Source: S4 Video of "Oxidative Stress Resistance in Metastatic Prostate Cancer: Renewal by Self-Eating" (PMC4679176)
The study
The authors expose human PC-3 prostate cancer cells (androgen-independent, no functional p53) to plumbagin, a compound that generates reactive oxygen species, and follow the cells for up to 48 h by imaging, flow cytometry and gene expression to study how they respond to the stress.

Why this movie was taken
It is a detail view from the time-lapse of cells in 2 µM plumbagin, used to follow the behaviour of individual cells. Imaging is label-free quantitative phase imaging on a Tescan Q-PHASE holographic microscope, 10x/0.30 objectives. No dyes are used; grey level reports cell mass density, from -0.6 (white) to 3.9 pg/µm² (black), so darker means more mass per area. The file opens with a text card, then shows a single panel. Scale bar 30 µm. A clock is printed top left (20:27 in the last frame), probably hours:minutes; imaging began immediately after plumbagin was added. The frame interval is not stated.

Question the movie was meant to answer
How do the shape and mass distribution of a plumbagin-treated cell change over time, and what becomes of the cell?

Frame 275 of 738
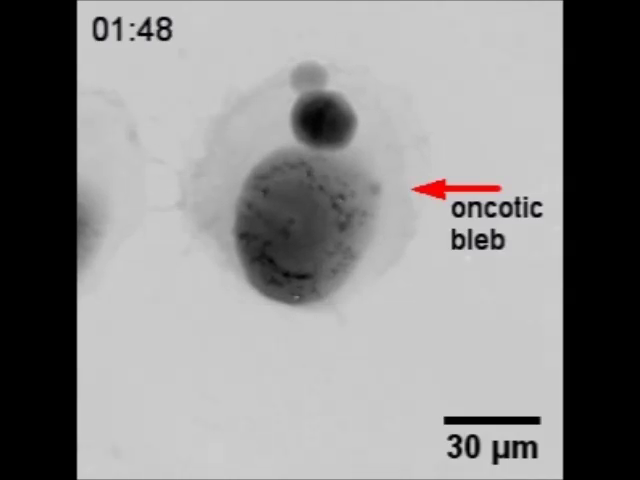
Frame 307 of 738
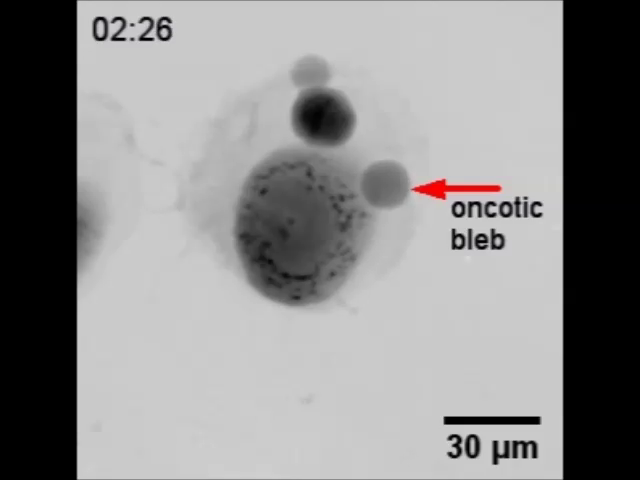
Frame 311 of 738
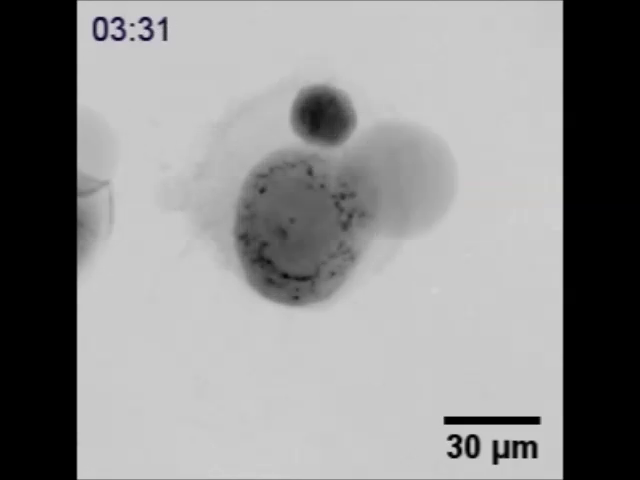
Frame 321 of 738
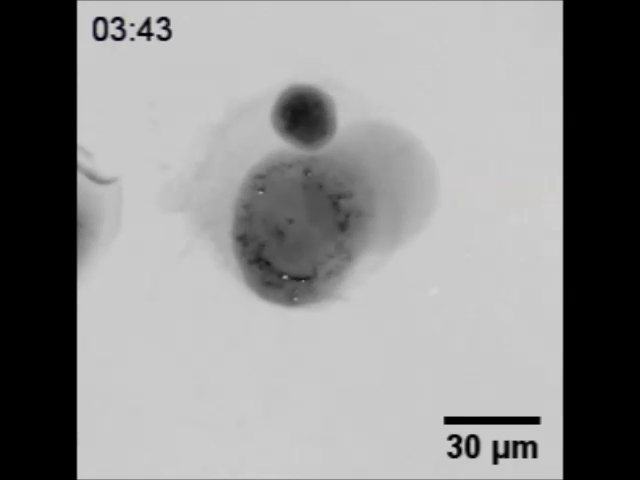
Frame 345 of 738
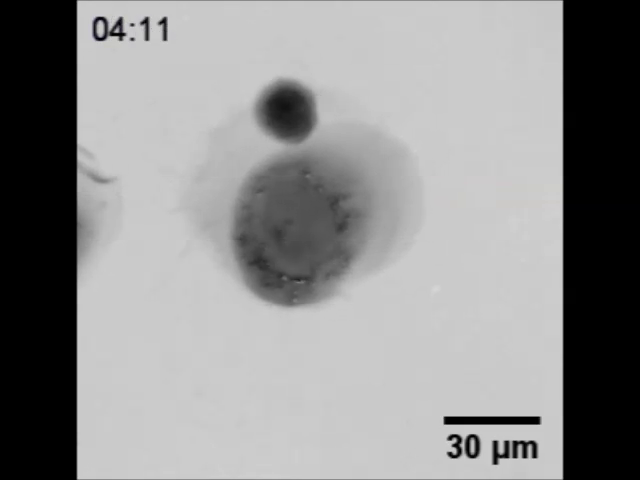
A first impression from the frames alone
Bleb diameter grows almost linearly with time, so water inflow scales with the bleb's own surface. The notes read rising volume rates (about 50, 380, 900, 1,200 µm³/min) as acceleration. The noted diameters (3, 15, 37, 42, 52 µm at 01:48, 02:26, 03:31, 03:43, 04:11) instead give about 0.32, 0.34, 0.42 and 0.36 µm/min. A constant radial rate means nearly constant inflow per unit bleb area. That points to a steady leak of ions and water through the bleb membrane itself, rather than a progressive failure or fluid pushed from the body. It also means the recording gap need not hide a burst. Two cautions: the estimates are few, and growth within 01:48-02:26 appears to slow. By Laplace's law, a wide bleb needs little pressure to reach rupture tension, so even dilute contents could eventually tear it (inference).

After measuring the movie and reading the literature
Death bleb fills from the cell, not linearly
The big bleb on this dying prostate cancer cell did not widen at one steady rate as proposed, and both blebs measured early in this movie gained solid material as they grew while becoming more dilute, so they were not filled only by water leaking in through their own membrane.

What cannot be tested comes first: these files hold no ion, osmolyte, dye or z-stack data, so why the bleb fills and where water enters stay open.

The proposal is that the oncotic bleb widens steadily, so that inflow scales with its own surface and fluid is not pushed from the body. Steady growth held in 0 of 3 blebs measured. The main bleb slows from 0.42 to 0.19 µm/min within the 42 minutes it can be watched. A chord measure agrees, and a synthetic linear bleb stays linear through the same fit. The upper bleb slows more. One S1 bleb enlarges and then stops, though its early growth could not be fitted.

The movie then skips 61 minutes. At 03:31 the bleb is 35-39 µm wide, above the 18-25 µm expected from the curves that fit the watched part. If it is the same bleb, growth sped up unseen. Later, its right edge retreats while the fitted circle widens, so no diameter can be trusted. The finding's average rates are roughly right as averages; they hide the changes.

Dry mass tests the mechanism, because water brings none. In 2 of 2 blebs in this movie mass rises with growth: 3.6 to 203 pg in the main bleb and 0 to about 86 pg in the upper one, while a control window stays within about 8 pg. The adjoining bodies lose mass, 142 and 51 pg. These losses are smaller than the gains, so that the solids come from the body is an inference. Concentration falls in 3 of 3 blebs, so water enters too. In S1 a sustained mass gain was not shown.

A near-constant inflow of solids appears in the main bleb only. The upper bleb's inflow fades to nothing, so it is no rule.

All six figures were opened. Fig 3E shows this bleb as stills; Fig 4B,C plot mass and area for an entotic pair only; no figure gives a bleb growth curve. The nearest paper opened, PMC6733836, already follows necrotic bleb growth and shows its dependence on Na+ and osmolarity; PMC6994697 describes large blebs and mass loss in lytic prostate cell death. What is left as new is a dry-mass record of two blebs.

Verdict: the linear law is not real, the leak-only reading is contradicted in this cell pair, and a burst in the cut is not excluded.

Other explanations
1. Leak of ions and water through the bleb membrane alone (the finding). Predicts steady dD/dt and fixed bleb mass. Rate falls in 2 of 2 blebs watched from birth; mass rises in 2 of 2. Under 3% as stated; a leak as one contributor remains possible.
2. Cytosol pushed in with no dilution. Predicts fixed concentration; it falls in 3 of 3. About 5% as sole cause.
3. A permeability burst inside the cut. Fits larger-than-trend size, loss of the upper bleb, change of the neighbour, core lightening GL 69 to 90, and a 4% whole-cell drop. About 50% as an addition; unseen, and a focus or medium change at the cut is not excluded.
4. A different or fused bleb at 03:31: about 15%.
5. Fit artefact for the slowing: rejected.

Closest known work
Nearest: PMC6733836 (opened, passages): Ag+-induced necrotic blebs in U251 cells, single-bleb area to about 200 µm² in 45 min, growth reduced by Na+ replacement or sucrose. Same: necrotic bleb kinetics and osmotic drive, tested. Differs: cell, agent, no dry mass. Left as new: only a dry-mass record of two blebs, not the growth or its cause.
PMC6994697 (opened, passages): Q-PHASE of lytic death in prostate cells with persistent large blebs and steep mass loss at rupture. No single-bleb budget in the passages read.
PMC13083957 (opened, passages): osmotic protein complexes in expanding blebs of living cells; other cause.
PMC3513597 (abstract only): Na+ influx, swelling, blebbing, rupture in oncosis.
PMC12699424, PMC9944300 (openings only): bleb expansion models.

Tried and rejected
Six growth laws compared. S1 fits before frame 653 failed the position check, so its early growth is unmeasured. Upper-bleb power fit did not converge and its frames 189 and 195 locked on the dark cell. Circle fits from 04:11 on are unstable and not interpreted. A constant solids inflow as a general rule was tested on the upper bleb and rejected.

